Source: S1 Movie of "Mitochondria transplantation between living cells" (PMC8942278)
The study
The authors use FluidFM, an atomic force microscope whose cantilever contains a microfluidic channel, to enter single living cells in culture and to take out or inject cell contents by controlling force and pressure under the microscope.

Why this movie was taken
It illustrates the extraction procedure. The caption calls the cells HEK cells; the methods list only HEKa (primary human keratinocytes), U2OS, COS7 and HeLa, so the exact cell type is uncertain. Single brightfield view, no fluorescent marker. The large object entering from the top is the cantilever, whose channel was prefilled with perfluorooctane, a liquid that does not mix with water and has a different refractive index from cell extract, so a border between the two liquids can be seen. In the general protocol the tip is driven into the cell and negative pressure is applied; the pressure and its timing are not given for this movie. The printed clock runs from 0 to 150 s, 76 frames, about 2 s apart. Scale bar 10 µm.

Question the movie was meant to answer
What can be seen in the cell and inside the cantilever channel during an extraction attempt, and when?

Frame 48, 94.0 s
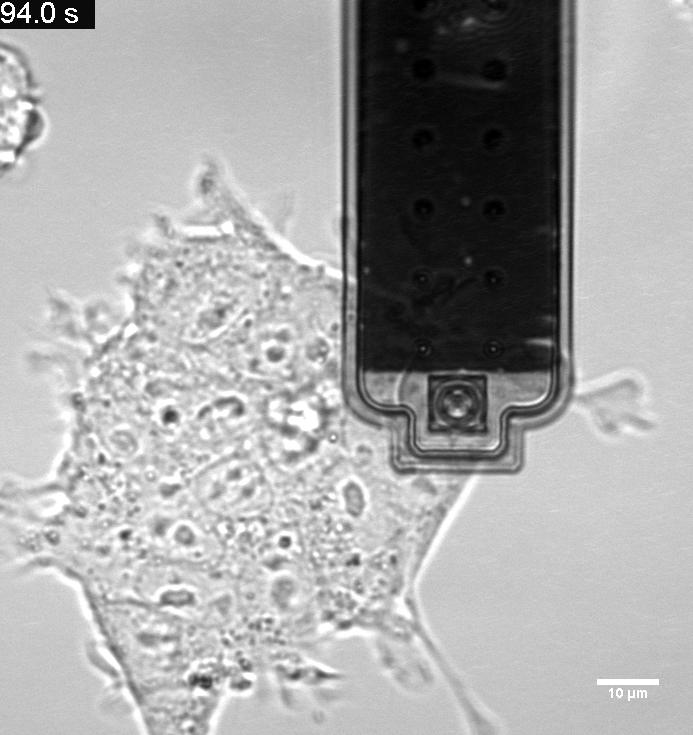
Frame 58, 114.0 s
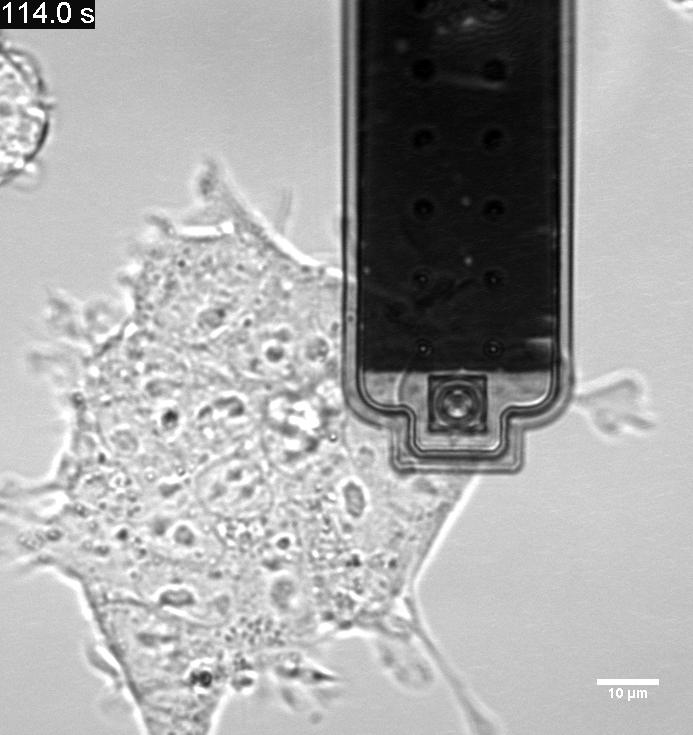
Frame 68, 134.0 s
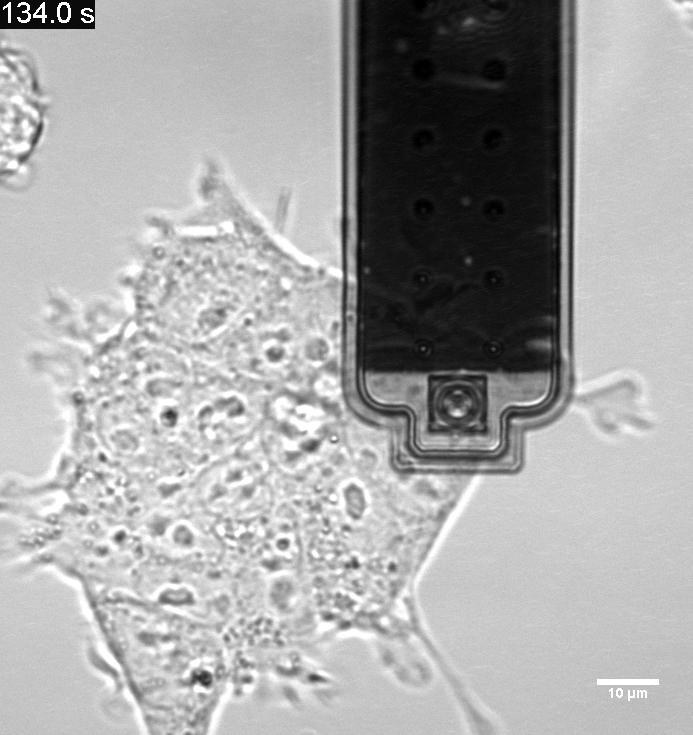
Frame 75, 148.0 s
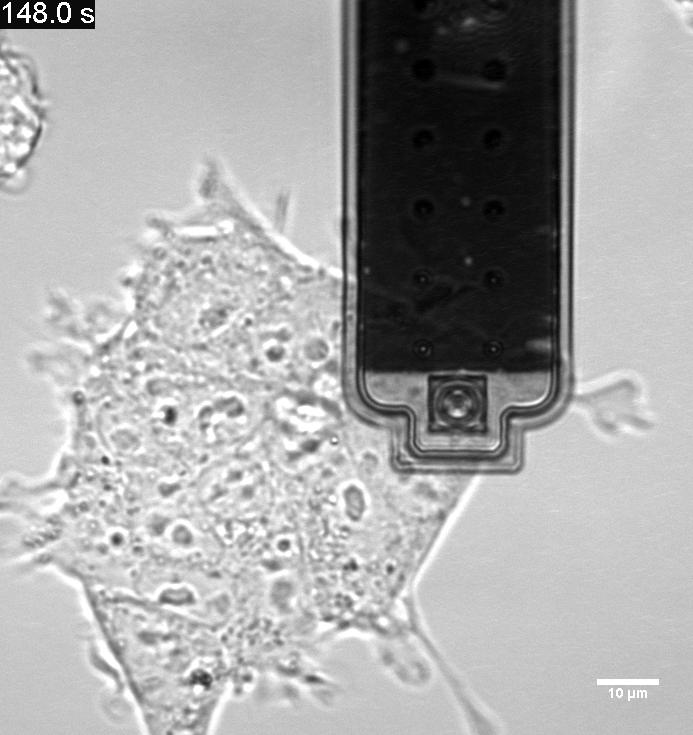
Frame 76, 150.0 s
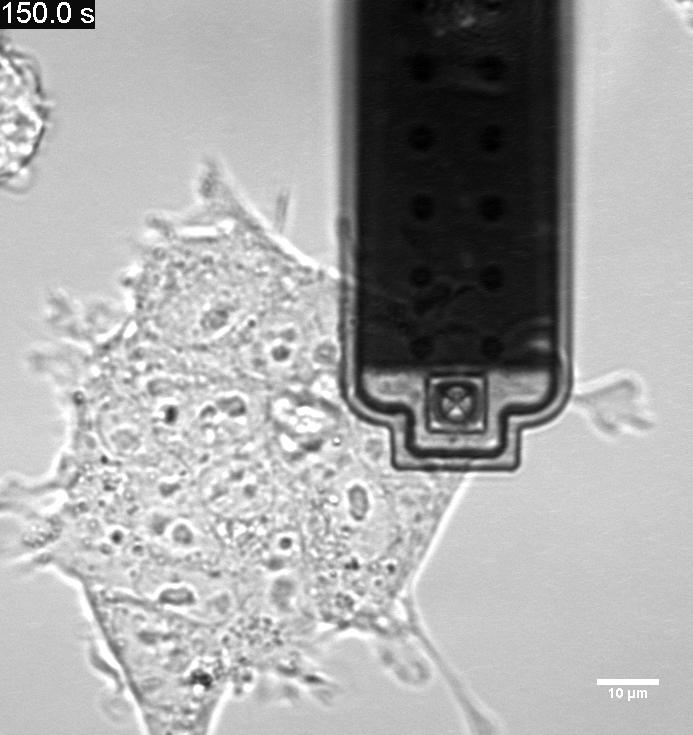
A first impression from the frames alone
Target cell recoils locally within 2 s as the probe changes focus. Seen: between 148 and 150 s the cantilever changes focus, the free edge that had held steady jumps inward by about 1 µm beside the probe, a large dense body shifts about 0.6 µm toward the tip and a fainter one about 2 µm, while distant structures barely move. Inference: elastic cytoplasm and cortex spring back once the load comes off, or membrane clinging to the rising tip pulls them in. The edge ends inside its line at 0 s, so a loss of volume or cortical tension that the pressed tip had hidden is also possible. This is the only moment when the target itself clearly responds.

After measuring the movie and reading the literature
Cell shifts toward the probe as it lifts
In one cell, in the single frame when the hollow probe moves at the end of the recording, the free edge and nearby contents shift by up to about 1.2 µm, mostly toward the probe, and the shift fades to almost nothing some 50 µm away, as expected if a soft body is being released.

The tests that would settle the cause are missing: no frame before insertion, none after the first lift frame, no force curve, no focus-only control. What follows is one cell, one lift.

In that one step the cell moves, and the movement is real. The free edge beside the tip jumps inward by up to 9 pixels, about 1.2 µm perpendicular to the edge, tapering to 0.2 µm some 15 µm along. Over the preceding ten frames it had varied by 0.1-0.3 pixel. Cytoplasm moves too: 0.7 µm at 13-20 µm from the tip (7 patches), 0.3 µm at 20-25 µm, under 0.1 µm beyond 43 µm, against 0.02-0.03 µm in the previous step. Most vectors point inward, not all: the strip left of the cantilever and a bright vacuole do not. The dense body moves 0.62 µm as claimed; the faint body's 2 µm could not be tracked.

Cell focus does not explain it: sharpness and edge halo hardly change, and a thin process touching the cantilever outline stays within 0.2 pixel. Background beside the cantilever does brighten slightly, so an optical share is not wholly excluded. A neighbouring cell shifts in the same frame, but does so at other times.

Unloading is the likeliest cause, though inferred. The general Methods give insertion under force, suction, pressure to zero, retraction. In fluorescence, organelles near the site are pushed outward in 2 of 4 movies opened (S4, S8) and jump partly back in 1 of 4 (S4); S5 showed neither in the steps tested, and S3 was not tested. No cantilever is visible there, so calling these entry and release is inference, and S4's return may be suction starting. Membrane clinging to the rising tip would also draw material inward.

Two of the first reader's points weaken. Comparing with the edge at 0 s cannot show lost volume, because the probe was already in its late position. And lift-off is not the only response: at rows 500-510 the edge moved inward 1.6-2.9 pixels by 38 s, then outward 3.2-3.9 pixels between 78 and 138 s. The early inward phase is compatible with some loss; the later one is not. The true interval may exceed the printed 2 s.

I found no mention or plot of this recoil in the passages, Fig 2, S1 and S2 Figs I viewed. Rapid, far-reaching motion from a local AFM load is known (PMC13008352). What remains is an ordinary instance on unloading, and a caution that positions in this cell under the pressed probe were displaced by up to about a micrometre.

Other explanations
1. Membrane or cortex clinging to the rising tip (about 11%; may also contribute). For: predicts inward motion. Against: nothing visible directly. Untested: needs z data or later frames.
2. Net volume or tension loss hidden by the pressed tip (about 8% as main cause). For: the edge ends 0.25-1.28 µm inside its 0 s line (horizontal), and it did move inward 1.6-2.9 px during the first 38 s at rows 500-510. Against: the probe outline is already in its late position at 0 s to within about 1.2 px, so 0 s is not an unpressed baseline; the edge later moved outward 3.2-3.9 px. Untested.
3. Optical artefact from focus or cantilever shading (about 5%). For: background beside the cantilever brightens 3.5 grey levels in the same frame; the unmoved process is thin and may lie in another plane. Against: cell focus and halo amplitude unchanged; process beside the cantilever still. A focus-only control is missing.
4. Stage drift or spontaneous motion (<1%). Against: distal structures static; the edge step exceeds all earlier ones at rows 500-560.

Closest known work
Nearest opened: PMC13008352 (keyword passages). AFM indentation of one side of a cell moves surface beads far away, in a fast phase ascribed to cortical tension and a slower poroelastic phase (estimates about 0.2-0.5 s). Same: local AFM load, cell-scale displacement, compatible time scale. Differs: loading not unloading, vertical bead motion, no extraction.
PMC6453879 (keyword passages): membrane and cytoskeleton deformation imaged during AFM indentation; differs: under load.
PMC8942278 (source, opened by passages): same experiment; recoil not found.
PMC3446885 (abstract only): viscoelastic response of fibroblasts to indentation.
Haase and Pelling 2013, 'Resiliency of the plasma membrane and actin cortex to large-scale deformation', listed in PMC6453879's references, by title probably closer; not found by search, not read.
Left as new: only an in-plane size and range for one cell at one FluidFM lift-off.

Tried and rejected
Cell focus change, stage drift, spontaneous motion. The 0 s edge as unloaded baseline: rejected, probe already in its late position. Faint body's 2 µm: matcher lost it. Longer hidden time gap: inconclusive. S8 step 7-8 and S4 steps 12-14, large in raw difference, have almost no radial motion. A check returned nothing and was rerun as 33. My first version misdated the edge creep and omitted its early inward phase; corrected here from a check.

